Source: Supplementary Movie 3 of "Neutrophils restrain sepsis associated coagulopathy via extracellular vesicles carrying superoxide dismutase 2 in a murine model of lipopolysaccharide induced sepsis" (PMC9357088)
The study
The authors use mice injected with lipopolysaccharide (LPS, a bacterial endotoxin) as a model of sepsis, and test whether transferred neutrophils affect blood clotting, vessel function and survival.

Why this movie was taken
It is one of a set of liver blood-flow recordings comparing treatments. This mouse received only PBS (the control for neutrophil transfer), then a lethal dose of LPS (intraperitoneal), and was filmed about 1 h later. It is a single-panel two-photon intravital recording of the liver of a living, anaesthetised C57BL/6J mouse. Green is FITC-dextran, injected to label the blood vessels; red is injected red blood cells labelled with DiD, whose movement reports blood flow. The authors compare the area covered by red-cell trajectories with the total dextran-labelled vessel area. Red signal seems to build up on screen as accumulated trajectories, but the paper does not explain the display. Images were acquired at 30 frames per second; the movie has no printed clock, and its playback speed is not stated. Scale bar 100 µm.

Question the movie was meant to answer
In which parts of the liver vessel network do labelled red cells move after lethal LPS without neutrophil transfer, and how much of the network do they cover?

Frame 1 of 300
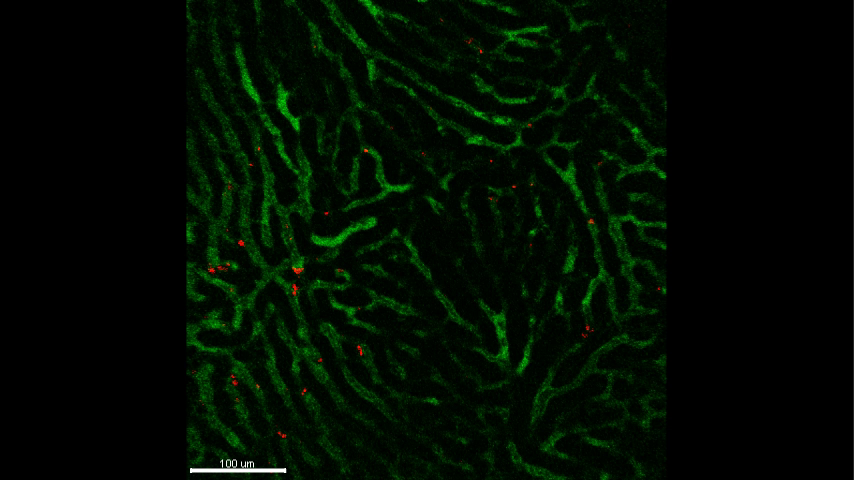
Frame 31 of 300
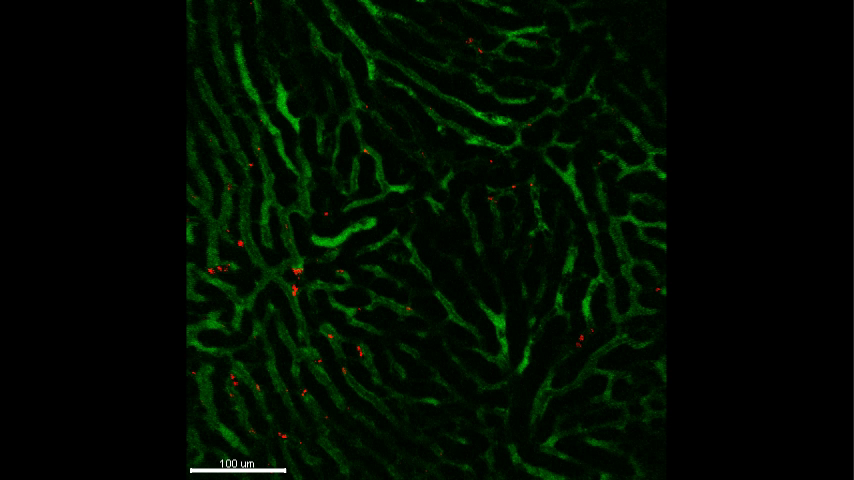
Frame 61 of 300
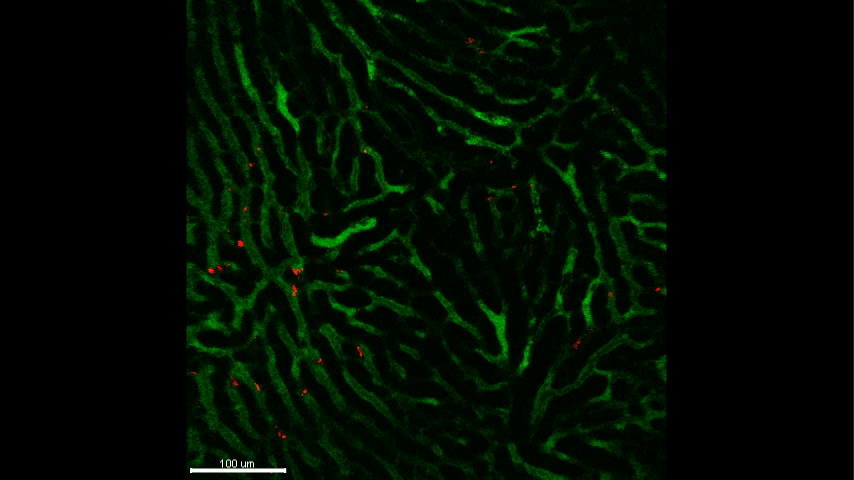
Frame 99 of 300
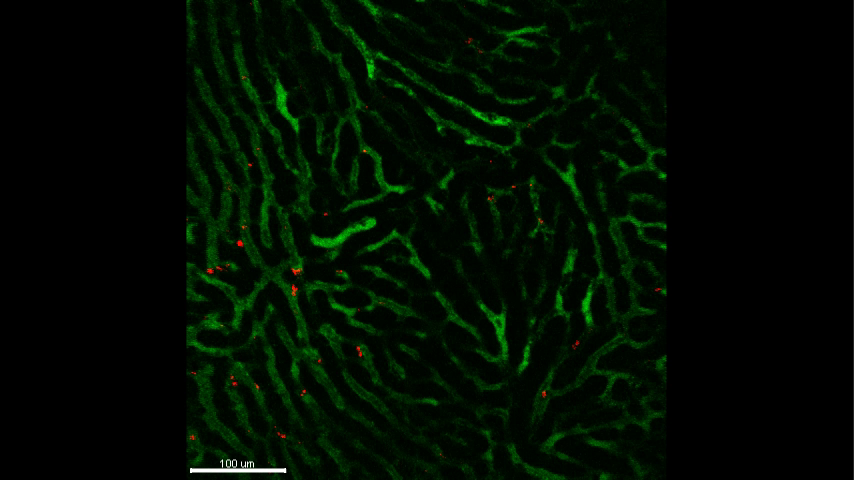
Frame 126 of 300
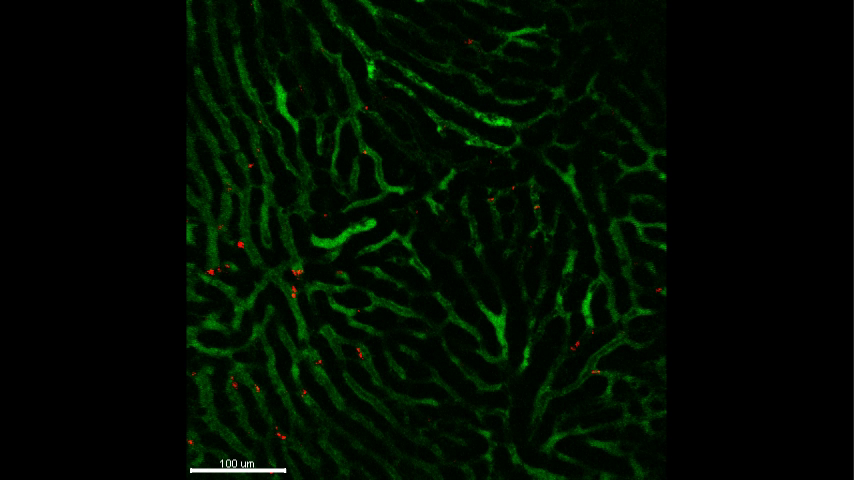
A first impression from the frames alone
Red-cell perfusion is missing from a whole sector rather than from scattered single capillaries. Seen: the final map leaves a contiguous fan-shaped territory with dextran but almost no red-cell tracks. Sinusoids on both sides, oriented toward the same dark channel, are densely tracked. Known: sinusoids interconnect, so random single-capillary plugs would be expected to give a more mottled loss. Inference: the deficit may arise at a shared upstream inlet (portal or inlet-venule constriction, or an inlet plug), or from plasma skimming at one branch that sends plasma but few red cells into the sector. Upstream control and capillary plugging would call for different treatments. One field with sparse tracer cannot decide, and normal lobules may also have poorly tracked sectors.

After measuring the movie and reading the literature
Liver areas missed by labelled cells are clustered
In one liver field of one mouse one hour after endotoxin, vessels not reached by labelled red cells lay together in large areas, and unlabelled cells still moved in a few of these vessels, so a missing track does not always mean a blocked vessel; why the area is missed was not tested.

What could not be tested comes first. Nothing in this movie identifies why an area lacks tracks: there is no inlet in view, no pressure, platelet or fibrin marker, no depth stack, and no second movie of the same treatment. The claim is about one field in one mouse.

The gap is real. In the final map, 3 of 18 fan segments are tracked, against 59 of 75 in the left/lower-left and 16 of 20 in the right-hand pair. But it is not a fan alone: the top right (2 of 41) and lower right (3 of 14) are also nearly empty. Dextran is as bright in untracked as in tracked vessels, so poor focus is unlikely.

The loss is clustered. Moran's I between nearby, unjoined segments is 0.46, and 0.24 after removing smooth gradients, beyond 2000 shuffles. None of three companion movies remains significant after the same correction. Three cautions apply: the largest-cluster test failed (p=0.14), the movie without LPS is weakly clustered before that correction, and segments of one vessel are not independent.

Untracked does not always mean unperfused. Unlabelled red cells appear as dark shadows. Among nine hand-traced fan paths, three show resolved motion: two untracked paths, perhaps stretches of one vessel, at 9-50 um/s toward the dark channel, and one vessel that runs the other way but is itself tracked. Fan3/fan7 and fan4 show fixed bands as if stalled; the rest are mostly unresolved. One lower-right path has brisk shadows and no map coverage. Automatically, motion was resolved in 8 of 48 untracked segments; the other 40 may be stalled or too noisy. Speeds assume 30 frames per second playback.

Several results count against a special slow-flow state after LPS. Autocorrelation showed no excess of slow motion in untracked segments here (p=0.50) but did in the primed-neutrophil movie. Slow untracked segments are no commoner here (6/48) than in the companions (4/15, 6/19, 0/4). Uneven dextran in untracked vessels also occurs in companions. Whether sparse labelling explains the empty vessels is unmeasured.

The best account, at about 45%, is a territory of low and unsteady red-cell flux with some stalled vessels, partly exaggerated by the map. A partial inlet narrowing or clustered local plugs remain possible. The reader's spatial point largely stands for this field; the causal point cannot be decided.

The paper reports only the area ratio and attributes its fall to microthrombi. Patchy early sinusoid narrowing with limited flow is already described in septic rats. What is left as new is the clustering measurement and a few counter-examples to reading the ratio as blockage.

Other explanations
1. Shared upstream constriction or plug (about 20%). For: contiguous gap beside tracked vessels. Against, weakly: cells still move in 2 untracked fan paths, and a tracked fan vessel runs the opposite way; the gap extends beyond the fan. Partial narrowing is not excluded. Untested: no inlet in view.
2. Clustered local plugs or stasis (about 20%). For: fixed bands in fan3/fan7 and fan4; 40 of 48 untracked segments without resolved motion; the paper shows fibrin and thrombi, at 4 h. Against: some vessels move. Untested: no platelet or fibrin label here.
3. Plasma skimming (not separable from the best explanation). For: single cells in bright plasma in 2 paths, perhaps one vessel. Against: slow motion and banding elsewhere.
4. Sampling or ordinary lobular variation (about 15%). For: coverage still rising at the last stage (0.096, 0.223, 0.389, 0.484); the no-LPS movie has weaker clustering; one brisk path is unmapped. Against: 0.15 against 0.73-0.74 in the same field.
5. Optical plane or focus: unlikely, as dextran brightness is equal; no depth stack to exclude it.

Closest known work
PMC4798538 (opened in full), the nearest: E. coli sepsis in rats; from 30 min, areas of dilated and narrowed sinusoids with limited flow, later with or without visible flow. Same: early patchy loss. Different: no tracer map, no clustering statistic, no vessel-by-vessel motion.
PMC1550823 (passages read): rat caecal ligation; non-perfused sinusoids raised from 5 h, portal flow down at 1 h. A percentage only in the passages read.
PMC2750163 (passages read): rat caecal ligation at 24 h; perfused sinusoid number unchanged; cites earlier reports of up to 30% loss. No regional pattern in the passages read.
PMC9357088 (source, passages read): same data, ratio only.
PMC12128961 (search opening only, not opened): perfusion defects in cisplatin-injured kidney.
Left as new: a clustering measurement in one field, and examples of unlabelled-cell motion in vessels the track map leaves empty.

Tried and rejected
Largest untracked cluster: not significant, p=0.14. Brightness and drift as causes: rejected. Autocorrelation as a field-wide slow-flow test: negative here, p=0.50. Shear velocity: resolved motion in 8/48 untracked segments here, slow in 6/48 against 4/15, 6/19, 0/4 in companions, so no support for an LPS-specific slow-flow class. Dropped from the first version: that oppositely directed vessels lie side by side among UNTRACKED vessels (the reversed one is tracked), and that zero labelled crossings is expected from sparse labelling (labelled fraction unmeasured).

